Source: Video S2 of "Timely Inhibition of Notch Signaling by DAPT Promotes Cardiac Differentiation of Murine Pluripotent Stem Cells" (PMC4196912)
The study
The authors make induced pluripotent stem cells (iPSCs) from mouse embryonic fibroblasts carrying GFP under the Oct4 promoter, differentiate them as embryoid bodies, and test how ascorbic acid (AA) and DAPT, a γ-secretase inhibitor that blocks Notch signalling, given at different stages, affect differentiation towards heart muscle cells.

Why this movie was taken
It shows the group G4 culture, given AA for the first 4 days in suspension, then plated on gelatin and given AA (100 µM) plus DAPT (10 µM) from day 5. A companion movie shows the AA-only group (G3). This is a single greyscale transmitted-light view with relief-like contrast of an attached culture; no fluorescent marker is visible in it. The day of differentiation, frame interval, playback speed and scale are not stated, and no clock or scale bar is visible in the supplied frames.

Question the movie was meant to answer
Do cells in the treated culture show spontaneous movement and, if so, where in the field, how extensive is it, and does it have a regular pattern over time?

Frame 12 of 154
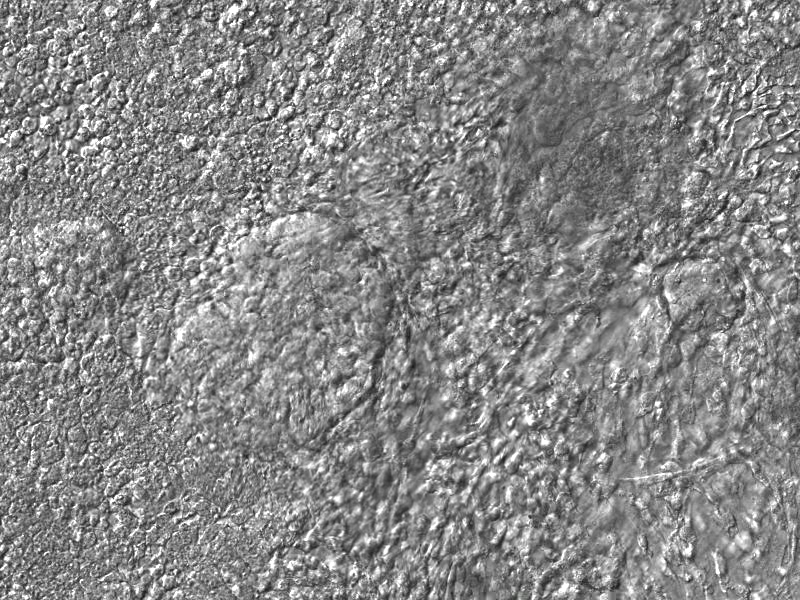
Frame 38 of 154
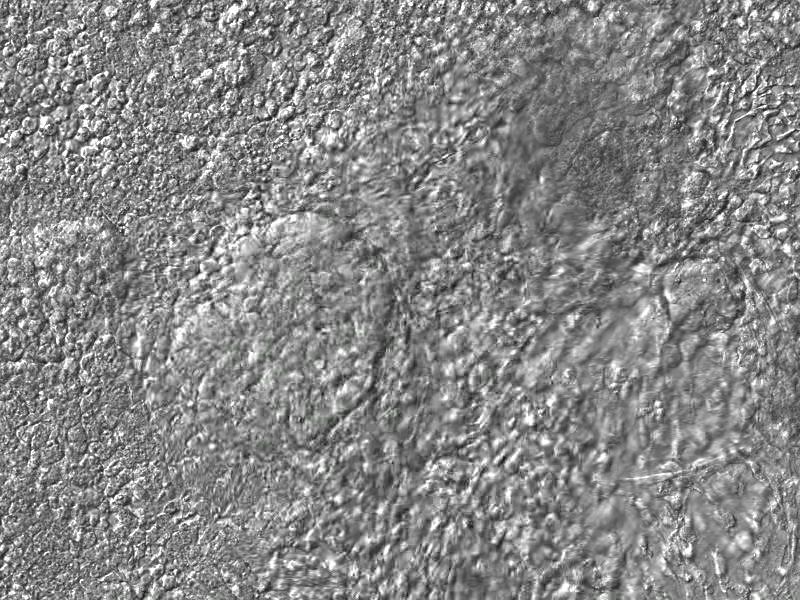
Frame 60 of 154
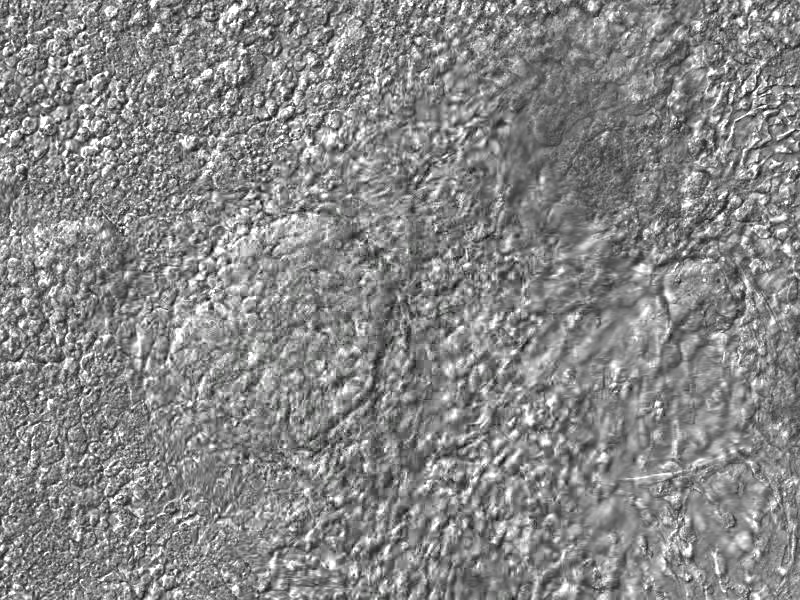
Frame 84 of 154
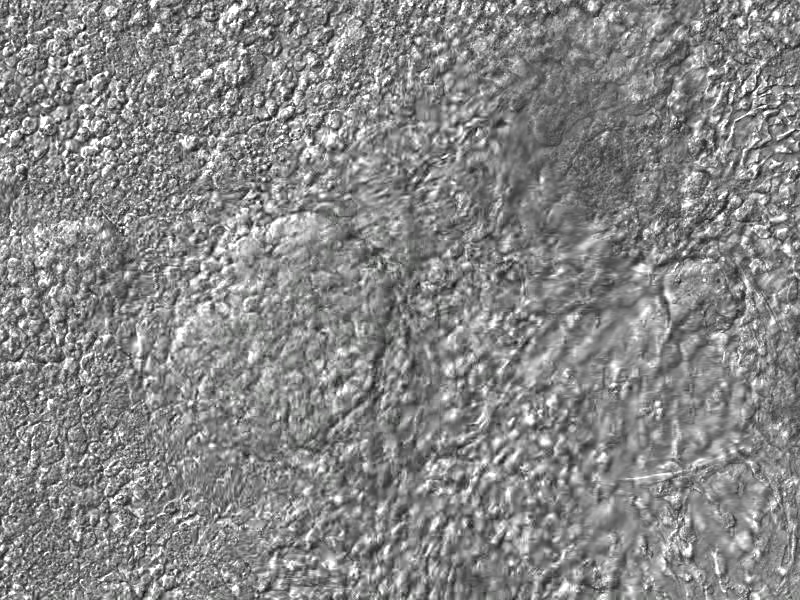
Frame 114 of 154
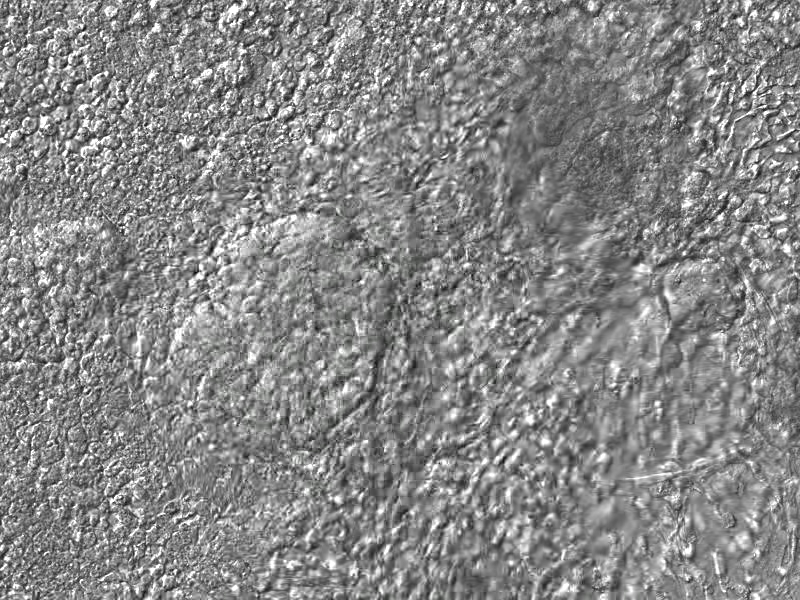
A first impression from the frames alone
Many beats are first visible along the same upper margin, before the mound's centre moves. Seen: at frames 12, 38, 57, 84, 119, 136 and 153 the notes record cells above the mound and at its upper-left margin already converging while the centre is nearly still. A repeated order across separate beats is not expected from random frame sampling. Inference: a fixed initiation site may lie at the rim of the aggregate rather than in its core. Established: an excitation front in a small coupled patch usually crosses quickly, so a lag caught at video rate could also mean slow conduction from immature or sparse gap junctions, or rim cells that are simply stronger or less tethered. Displacement alone cannot separate these.

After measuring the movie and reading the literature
Edge moves first, but shortening includes the centre
In one filmed patch of beating heart-like cells, the upper-left edge of the mound visibly moved ahead of the centre in all 15 beats caught while starting, but the tissue that shortens first is a band reaching from that edge into the middle of the mound, so the edge is not shown to be where beats begin.

First, what cannot be told: the movie has no electrical or calcium signal, frame interval or scale, so where excitation begins and how fast it spreads are untested. The one available test of a rim start came out against it.

What is seen. The patch beats 18 times in 154 frames. Because beats and camera are out of step, 15 beats have a frame caught during the rise. In 15 of 15, cells at the upper-left margin of the mound are further into their movement than the core. This holds when the margin is scaled to its own maximum (0.68-0.83 against 0.12-0.21 at six of the reader's frames) and two tracking methods agree. The top margin leads less reliably (13 of 15) and not at the two earliest samples. So the reader's observation is right, best stated for the upper-left.

What it means. Motion is not shortening. Where tissue draws together, the meeting point itself hardly moves. Mapping convergence at the earliest samples (frames 93, 103, 136) shows a band from the upper rim down into the middle of the mound. The inner point and the mound centre converge as strongly as the rim or more strongly, and the strongest point is interior in two of three beats. The quiet centre is therefore probably quiet because it is pulled from all sides, not because it is late. What is late is the left rim lower down and the lower mound, near zero at these samples and strong afterwards.

The start is still not simultaneous everywhere: a single pattern growing in size fails at onset, and upper-left cells are drawn in and then partly let back. Interlacing, duplicate frames, row readout and noise do not account for it. Slow conduction, different contraction delays and passive lag remain open. In human iPSC sheets contraction order did not follow electrical order (PMC7511828).

The AA-only movie also has a fixed order, lower cluster before upper in 13 of 14 onsets with one tie, in a different geometry. With one field per group nothing can be said about DAPT.

The paper reports no order or origin in the text and figures examined. The nearest known case is edge-born, often switching electrical foci in mouse ventricular cultures (PMC9541716). What remains new is this single example: a repeatable mechanical start in one aggregate whose edge moves first while its core shortens in place. It is real but modest.

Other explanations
Fixed initiation confined to the rim (the reader's). For: rim motion first, 15 of 15. Against: interior convergence equal or stronger at the earliest samples, 2 of 3 beats strongest inside. About 15%.

Near-synchronous excitation with local differences in excitation-contraction delay or rise time. For: in human iPSC sheets contraction began at several sites and did not follow electrical order (PMC7511828). Against: nothing in this movie. Compatible with the best reading; about 35% as the cause of the order.

Slow conduction from the band outward. For: later left-rim and lower-mound shortening. Against: no timing or scale, so no speed. Untested; about 35% as the cause.

Amplitude or tethering only. Against: biphasic upper-left path, different relaxation path, poor single-pattern fit at onset. About 5%.

Passive lag of thick tissue: cannot be excluded for the later regions.

Camera or codec artefact. Rolling readout: blocks on nearly the same rows, (200,290) and (330,280), differ strongly. Interlacing: odd and even rows change equally. Duplicate frames: none. Frame blending: onset frames are not a weighted mean of neighbours, but ordinary motion would fail this fit too, so the test is weak; the onset map differing from the peak map (correlation 0.49-0.70) argues against it better. Below 3%.

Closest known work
Nearest: PMC9541716 (opened, passages). Same: mouse heart-cell cultures with a spatially localised origin, there at the edge of the preparation. Differs: electrical, primary ventricular cells, and the site switches often; here mechanical order was the same in 15 of 15 sampled beats of one short clip, and its origin is not confined to an edge.

PMC7511828 (opened, passages): human iPSC sheets, field potential plus motion vectors. Same: ordered contraction from video. Differs: monolayer; contraction started at multiple sites and did not follow electrical order.

PMC9135279 (opened, passages): electrode-array software for pacemaker origin and its shifts; method only.

Search results not opened: PMC4575154, PMC5684290, PMC10643565.

Left as new: only this instance, a mouse iPSC aggregate whose edge moves first while its core shortens in place. Nothing matching turned up in the searches run.

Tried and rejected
My first report placed the first shortening at the rim and set aside the inner point (292,315) because its strain ratio was unstable. That was wrong: tested directly, it and the mound centre converge at the earliest samples as much as the rim or more; a check already gave interior loci at frames 103, 119 and 136. Also rejected: synchronous single pattern, noise, interlacing, duplicates, row readout. Not attempted: conduction speed (no frame interval or scale).

